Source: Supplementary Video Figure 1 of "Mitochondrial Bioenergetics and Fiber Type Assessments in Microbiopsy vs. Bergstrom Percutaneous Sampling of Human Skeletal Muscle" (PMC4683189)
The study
The authors compare two needle methods (Bergstrom, 5 mm; microbiopsy, about 2 mm) for sampling vastus lateralis muscle from healthy adults. Fibres are teased into small bundles and permeabilized with saponin for mitochondrial assays, with or without blebbistatin, a myosin II ATPase inhibitor.

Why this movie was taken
To document the conformation of a bundle after ADP is added. This one should be a Bergstrom bundle without blebbistatin. It is in MiR05 respiration buffer with 5 mM pyruvate and 2 mM malate, kept at 33–37 °C by a heated metal block; 2 mM ADP is added. Single colour view from a smartphone camera, no fluorescent marker. The paper says each video lasts 4 min; whether playback is sped up and the exact moment of ADP addition are not stated. No scale bar; bundles were prepared at about 2–7 mm.

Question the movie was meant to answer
Does the bundle's conformation change after ADP is added and, if so, how and over what time?

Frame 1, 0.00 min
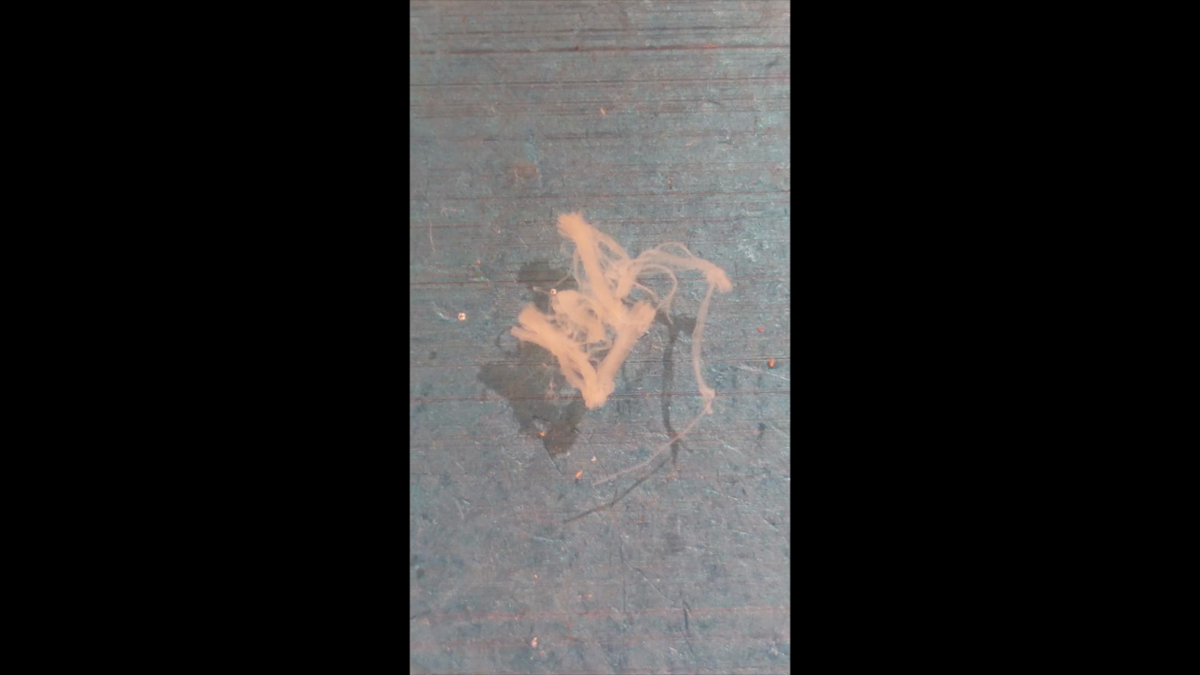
The bundle is human thigh muscle teased into groups of long, multinucleate fibres, each packed with actin–myosin sarcomeres and with mitochondria lying between the myofibrils. Saponin removes cholesterol from the plasma membrane, so ADP should diffuse straight in while the mitochondria and contractile lattice stay largely intact. Pyruvate and malate feed the respiratory chain; added ADP lets ATP synthase use the proton gradient, and ATP leaves through the adenine nucleotide translocase. The same nucleotides reach myosin. MiR05 chelates calcium, which should keep the thin filaments off, but in other skinned-fibre work, ADP with little ATP favours strongly bound cross-bridges, which can activate the thin filament and produce force without calcium, more readily when warm. With myosin presumably uninhibited here, the test is whether ADP makes an unloaded bundle shorten.

At this moment the fibres look mostly extended and well separated: thick fascicle pieces fold into a V, thin strands arc loosely between them, and one long, slender strand trails free, its offset shadow suggesting that it floats unanchored. The pale tissue fits myoglobin washing out of permeabilized cells. The bends and frayed ends probably come from dissection, and gentle curves alone cannot prove full relaxation. This is my reference shape, though ADP may already be present.

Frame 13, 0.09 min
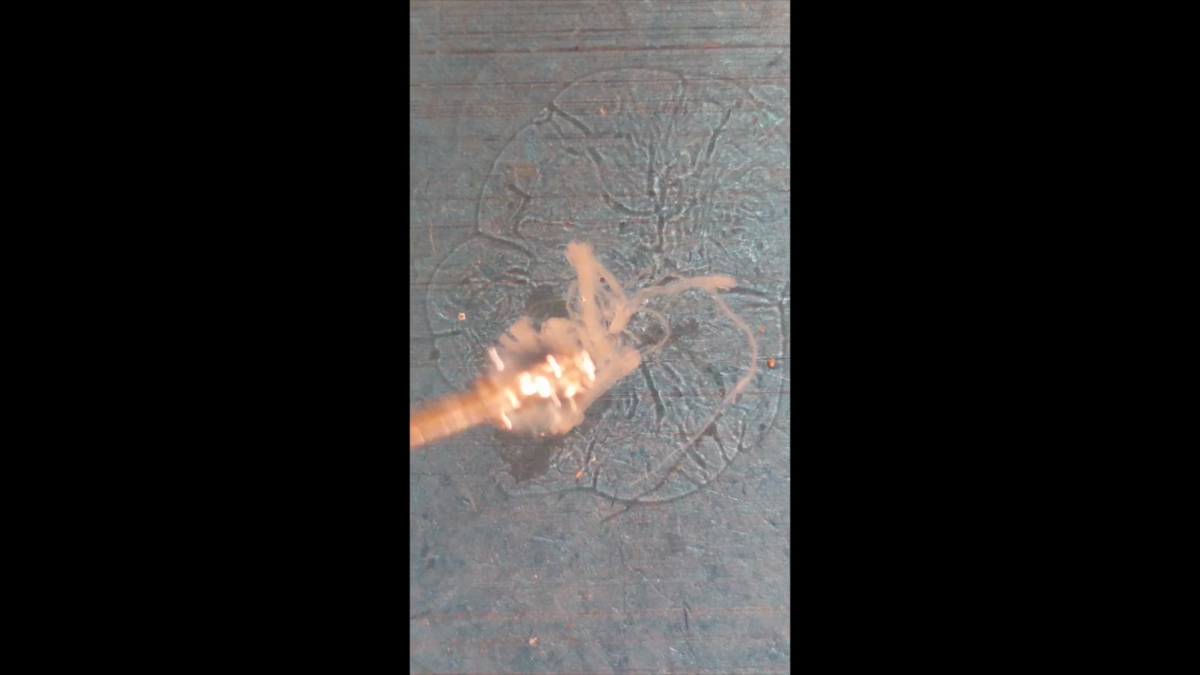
The bundle is probably meeting ADP only now. A pipette lowers a hanging drop over the tissue and releases it between 0.08 and 0.09 min, and a lobed, branching pattern of bent light at once spreads around the fibres, as expected when a concentrated stock mixes with the buffer. A further drop already hangs from the tip, so dosing is probably not finished. The liquid is unlabelled, but this makes my earlier idea that ADP was already present less likely, and the 0.00 min shape can serve as the baseline: the visible fibres held it until release.

The fibres then shift together. The upper fascicle end is displaced toward the rest of the bundle, and the slender strand loses its kink and bows outward. Flow pushing unanchored tissue explains this better than cross-bridges, because the strand swings sideways without clear shortening. ADP should cross a single permeabilized fibre in seconds but take longer to reach a thick fascicle's core, so any myosin response may lag. The pipette and its drop hide the folded fascicles, so contraction there cannot be judged.

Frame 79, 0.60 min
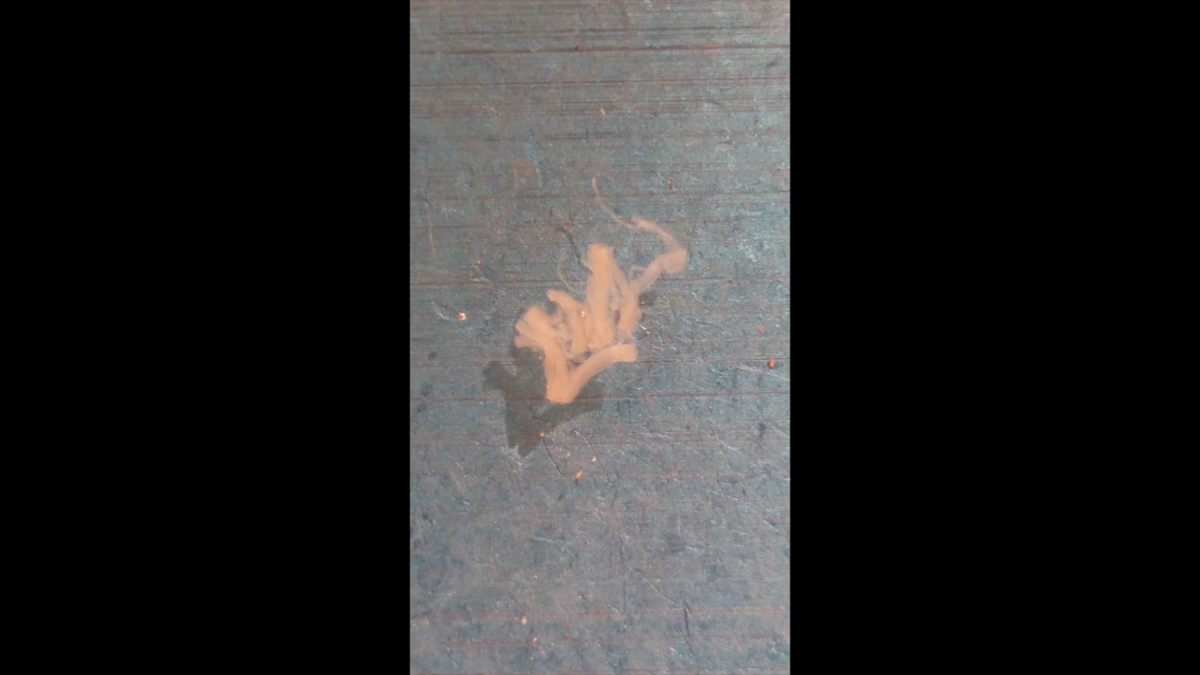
The bundle receives more solution and then begins to contract, with its slender strand changing most. The second drop is released at about 0.12 min, and the pipette lingers among the fibres until about 0.17 min, leaving a last small swirl. After the mixing pattern fades, by about 0.26 min, the slender strand keeps swinging round through 0.60 min, ending curled back over the upper fascicle. Its visible length is about half that at 0.09 min, and its base looks thicker. Flow could still turn it, and tilting would foreshorten it, but sustained loss of length with thickening fits sliding filaments better than drift alone. The loose loop beside it is also drawn in.

The thick fascicles change less: the limbs of the V and the upright piece shorten gradually, by roughly a tenth at most, their ends look blunter and the gaps between them narrow. Thin-first shortening is what diffusion would predict, because ADP reaches the core of a fascicle later. Underneath, ADP-biased cross-bridges probably switch on the thin filaments without calcium; in skinned pig heart muscle, ADP raises force at very low calcium (PMC9737397). ATP, perhaps made by the mitochondria, would let myosin cycle. The movie cannot separate these steps.

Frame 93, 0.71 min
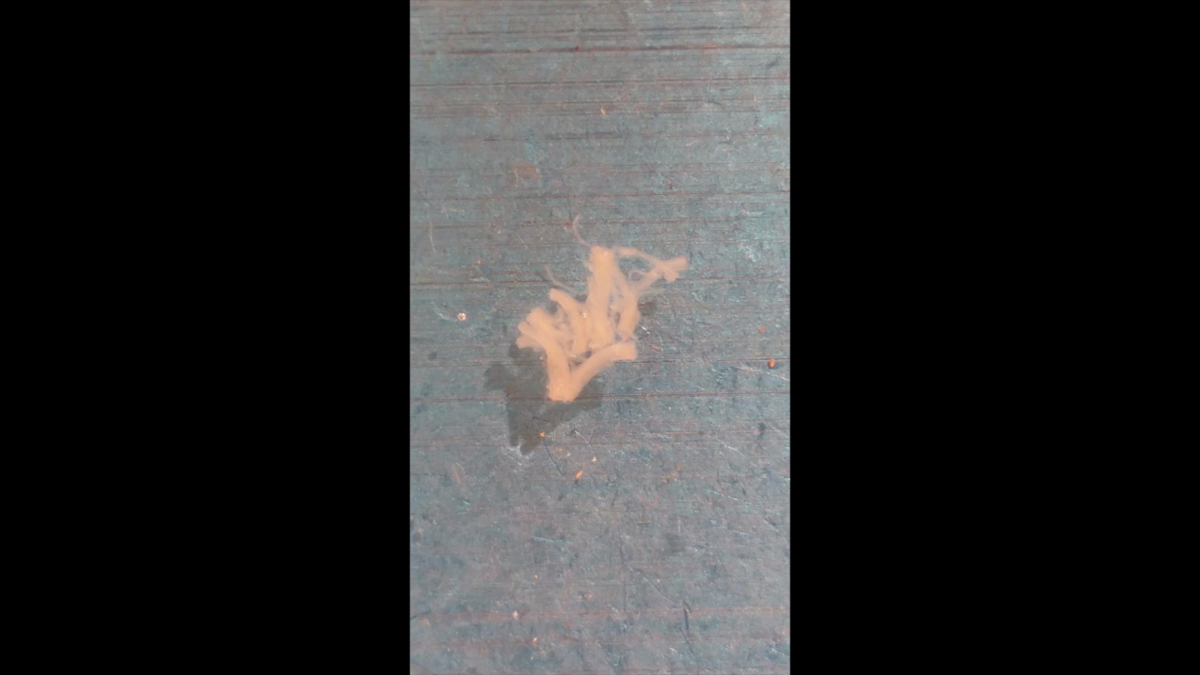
The slender strand is now mainly bending rather than shortening, while the thick fascicles continue a slow contraction. The strand folds at the elbow near its attached end and sweeps down across the top of the upright fascicle, so that its fine tail pokes out on the far side as a small curl. Most of this happens by about 0.67 min, and then it nearly stops. Its visible length hardly changes, and the elbow tightens into a blunt, split-looking end, so the thickening I read as contraction at 0.60 min may partly be tissue folded over itself.

Uneven shortening could still drive the fold: if myosin pulls harder in fibres along one side of a strand, the strand curls toward that side. But a second fine strand beside the upright fascicle swings outward, in roughly the same direction, so residual flow remains possible.

The V's bend rises and the upright's top sinks, shortening their combined span by about 2% in under seven seconds. Because the two ends move toward each other, a current carrying the whole bundle does not explain this, though slight tilting could. Tension against neighbouring fibres may build at the same time, which the movie cannot measure.

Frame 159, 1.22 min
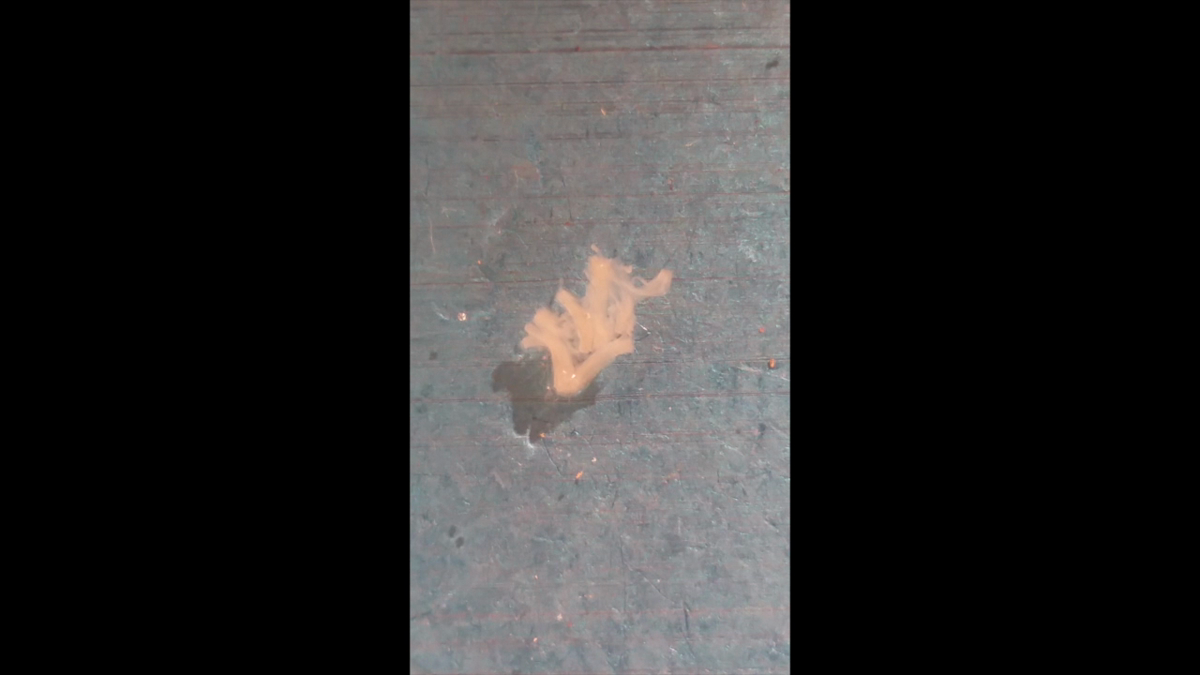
The bundle is now clearly pulling in on itself, in thick and thin parts alike. The slender strand lies folded across the top of the upright fascicle, and its two ends approach each other: the fine tail beyond the upright curls into a hook by 0.80 min and is drawn back over the top as a stub, while the blunt elbow retreats the other way, mostly after about 0.95 min. The fine strand beside the neighbouring curved piece also withdraws. This convergence weakens the residual-flow explanation I kept open at 0.71 min, since one current would carry both ends of the strand the same way, though curling out of view could exaggerate the loss of length.

The thick fascicles join at a steady rate: the V and upright piece together shorten by about a tenth, without slowing through the interval, and the gaps between them fill in.

Sustained shortening suggests cycling myosin rather than static rigor bonds, so ATP is probably present, made by mitochondria or by adenylate kinase from ADP. Neither source is visible here.

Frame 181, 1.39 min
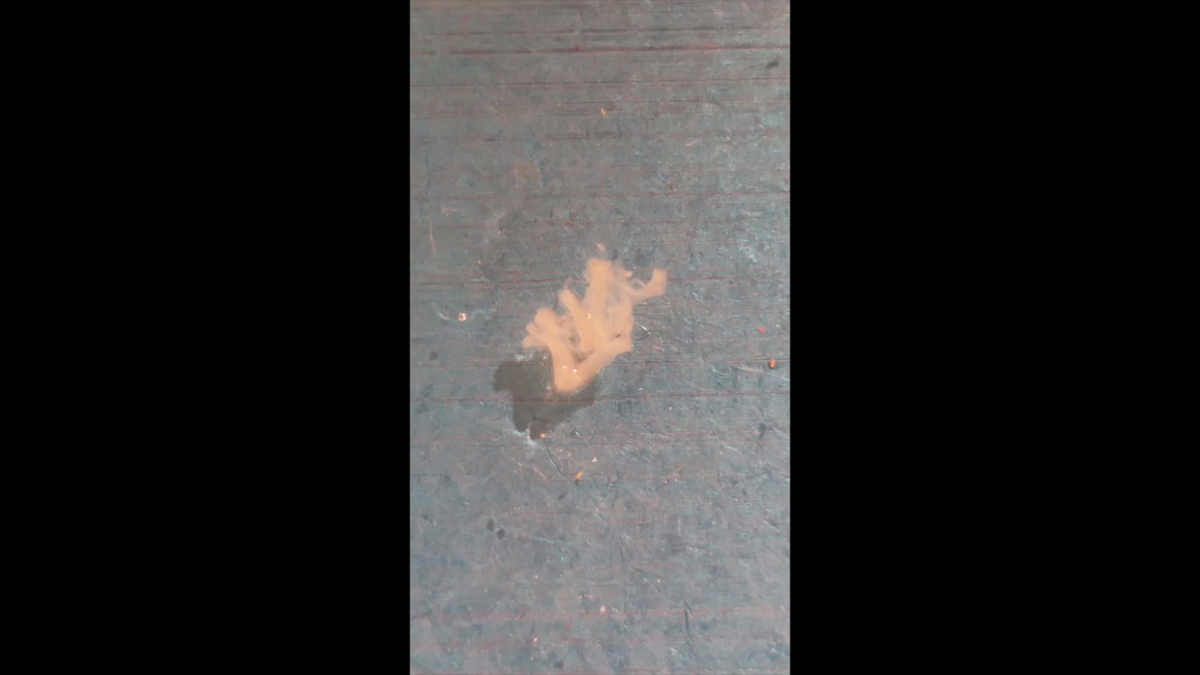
The bundle is still contracting, and so far without clear slowing. The elbow of the slender folded strand draws in steadily by about 3% of the bundle's span, its blunt end turning squarer and more upright. The bend of the V rises while the top of the upright fascicle sinks, so their combined length falls by about 4% in ten seconds, much the same pace as before 1.22 min. The gaps between fascicles, already mostly filled, change little.

Loose specks away from the tissue drift the opposite way to the retracting strand. The fluid is therefore still moving, but this drift does not explain the strand's withdrawal, though flow beside the bundle could differ.

No fibre visibly re-extends. A steady pace across thick and thin parts fits myosin that keeps cycling through successive attachments better than bonds that have already locked. In skinned heart muscle, raised ADP slows myosin's detachment from actin (PMC9737397), which would make such shortening a matter of minutes rather than a twitch. The movie shows the pace, not the cross-bridge state.

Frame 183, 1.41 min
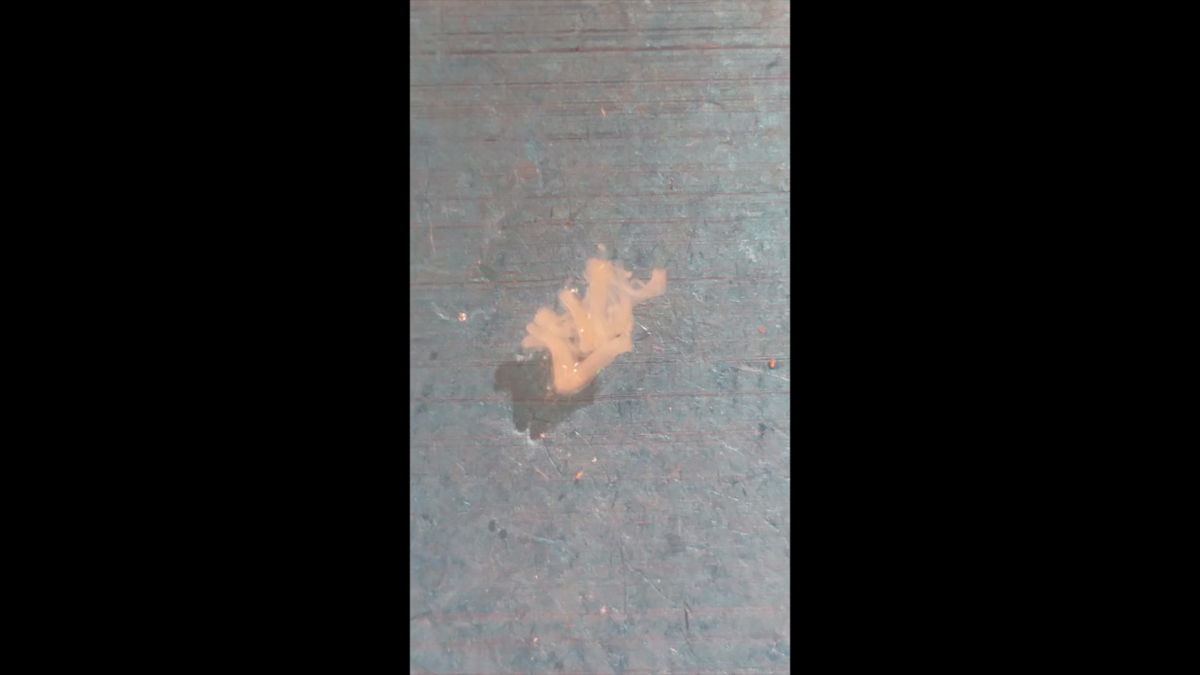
The bundle holds its shape over this interval of about a second. The slender folded strand keeps its squared, upright end, and the V and upright fascicles keep their lengths and the gaps between them. The lighting shifts and new glints appear on the tissue, but no mixing pattern like the one at 0.09 min accompanies them, so they are not evidence of a second addition or a change in the fibres.

This says little about whether contraction has ended: at the slow rate seen up to 1.39 min, a second's shortening would be too small to resolve. It does show no abrupt twitch and no quick recoil. The contracted arrangement therefore persists, probably because cross-bridges are still attached, either cycling slowly with ADP delaying their release or held in rigor-like bonds. Unloaded fibres may also stay short after myosin lets go, since little is pulling them back out, so a steady shape alone does not prove continuing force.

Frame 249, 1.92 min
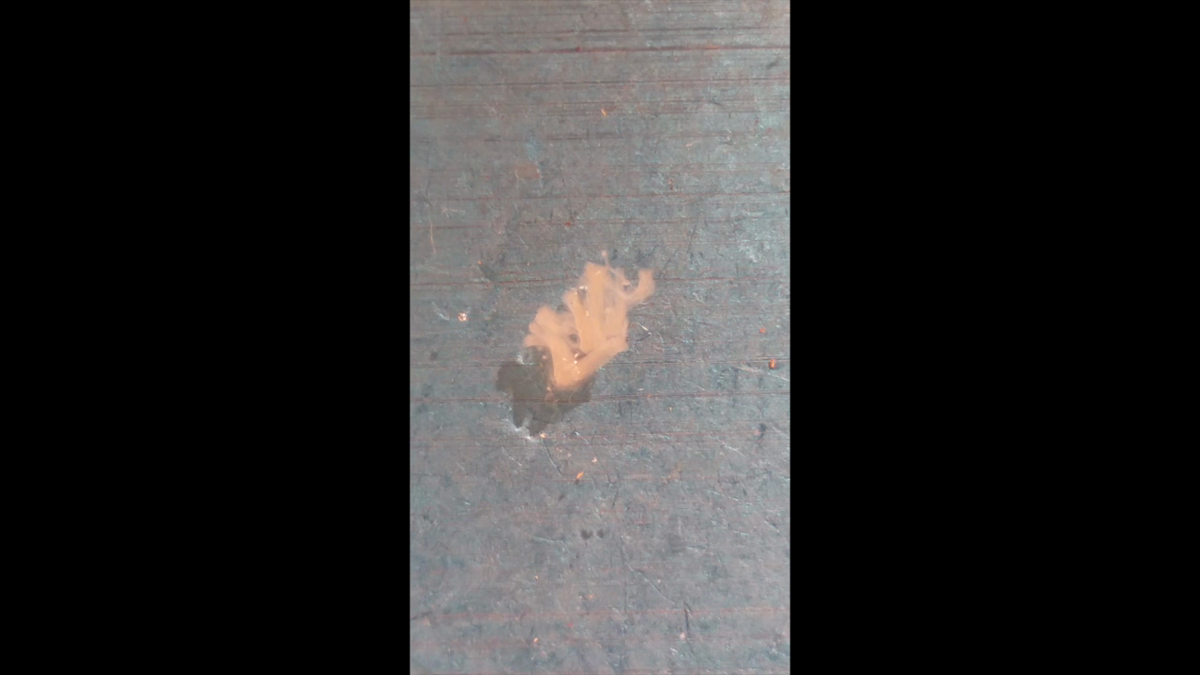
The bundle is still contracting, so the stillness at 1.41 min was not an endpoint, but the pace is now beginning to fall. The slender folded strand keeps drawing toward its base and bends from a squared elbow into an upturned hook. The thick fascicles yield too: the upright piece settles, the bend of the V rises and the free corner of its lower limb draws in, reducing their combined span by roughly 8%, with no visible re-extension. Tilting could account for some of this.

Drifting specks again move opposite to the strand, then nearly stop after about 1.75 min while its shape continues to change. This makes flow a weaker explanation and active shortening a stronger one. The hook probably forms because fibres shorten unequally across the strand.

Continued shortening fits some myosin still cycling, probably with ADP slowing detachment, rather than every cross-bridge being locked in rigor. Rising elastic resistance as sarcomeres shorten could explain the falling pace. The stub above the upright fascicle now shows as a fine stalk with a knob, running down toward the inner side of the hook; it is the tail of the same folded strand, and it keeps closing on the hook.

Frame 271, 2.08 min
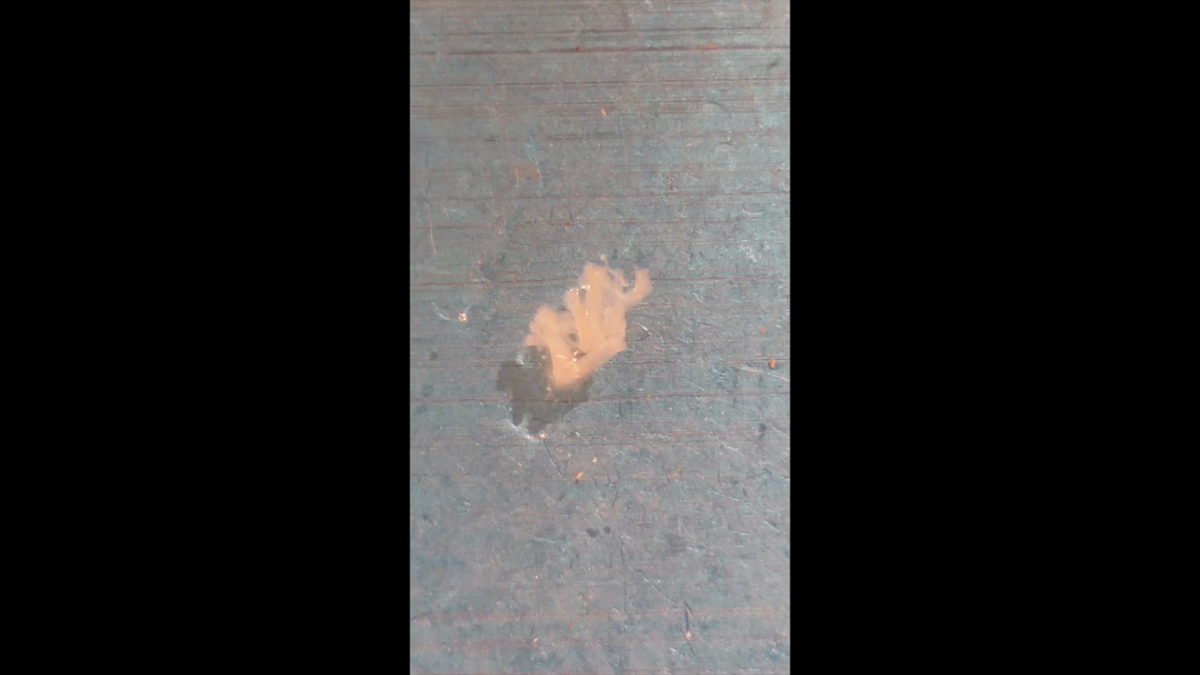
The bundle is still tightening, more slowly than before. The hooked strand draws toward its base by about 2% of the bundle's span while its upturned tip stays raised, and the knobbed stalk above the upright fascicle sinks a little. The thick fascicles share in this: the V's bend rises, the free corner of its lower limb moves inward, and the combined span of V and upright falls by between 1 and 2%. All these changes are gradual, and there is no recoil.

Loose specks drift opposite to the hook's withdrawal, and slightly toward the bundle, until about 2.00 min, then return, whereas the hook keeps one direction throughout. This adds modest support for withdrawal driven by the fibres rather than carried by the fluid, although slight tilting could produce a change this small.

Some myosin is probably still cycling in thick and thin parts alike, slowed by ADP and working against growing elastic resistance. Part of the thick tissue could also be held in rigor-like bonds. Without force or sarcomere measurements, the movie cannot tell these apart.

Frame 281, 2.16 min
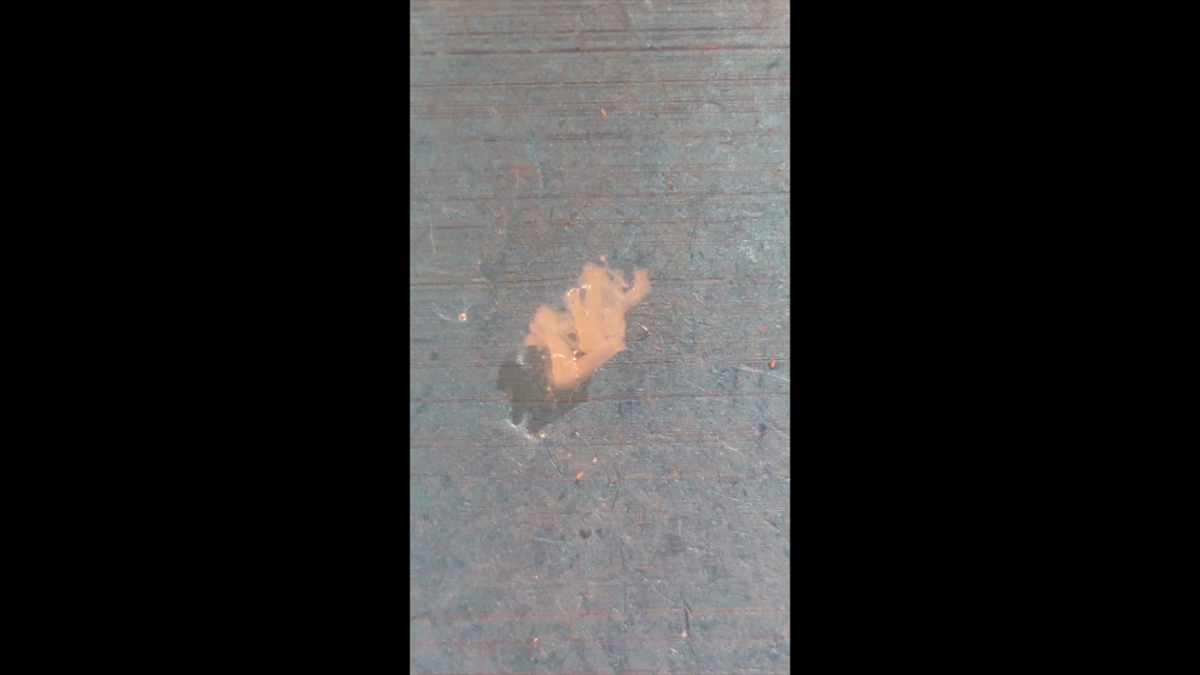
The bundle tightens by barely 1% over these five seconds or so, at nearly the pace seen up to 2.08 min. The hook keeps its upturned tip and the knobbed stalk its place above the upright fascicle, but the hook, the V's lower corner and the top of the upright each edge inward by amounts close to the limit of what can be resolved. The paired shadows of loose specks below the bundle shift slightly sideways, in roughly the direction the hook is withdrawing. Flow is therefore a weaker control here, although the V and upright close from opposite ends, which drift would not produce.

The absence of recoil fits cross-bridges that remain attached, probably cycling very slowly with ADP delaying their release, with some perhaps locked where ATP is scarce. Fibres that had relaxed but had nothing to stretch them back out would also stay short, but would not keep shortening. The interval is too brief to say whether contraction is nearing its end.

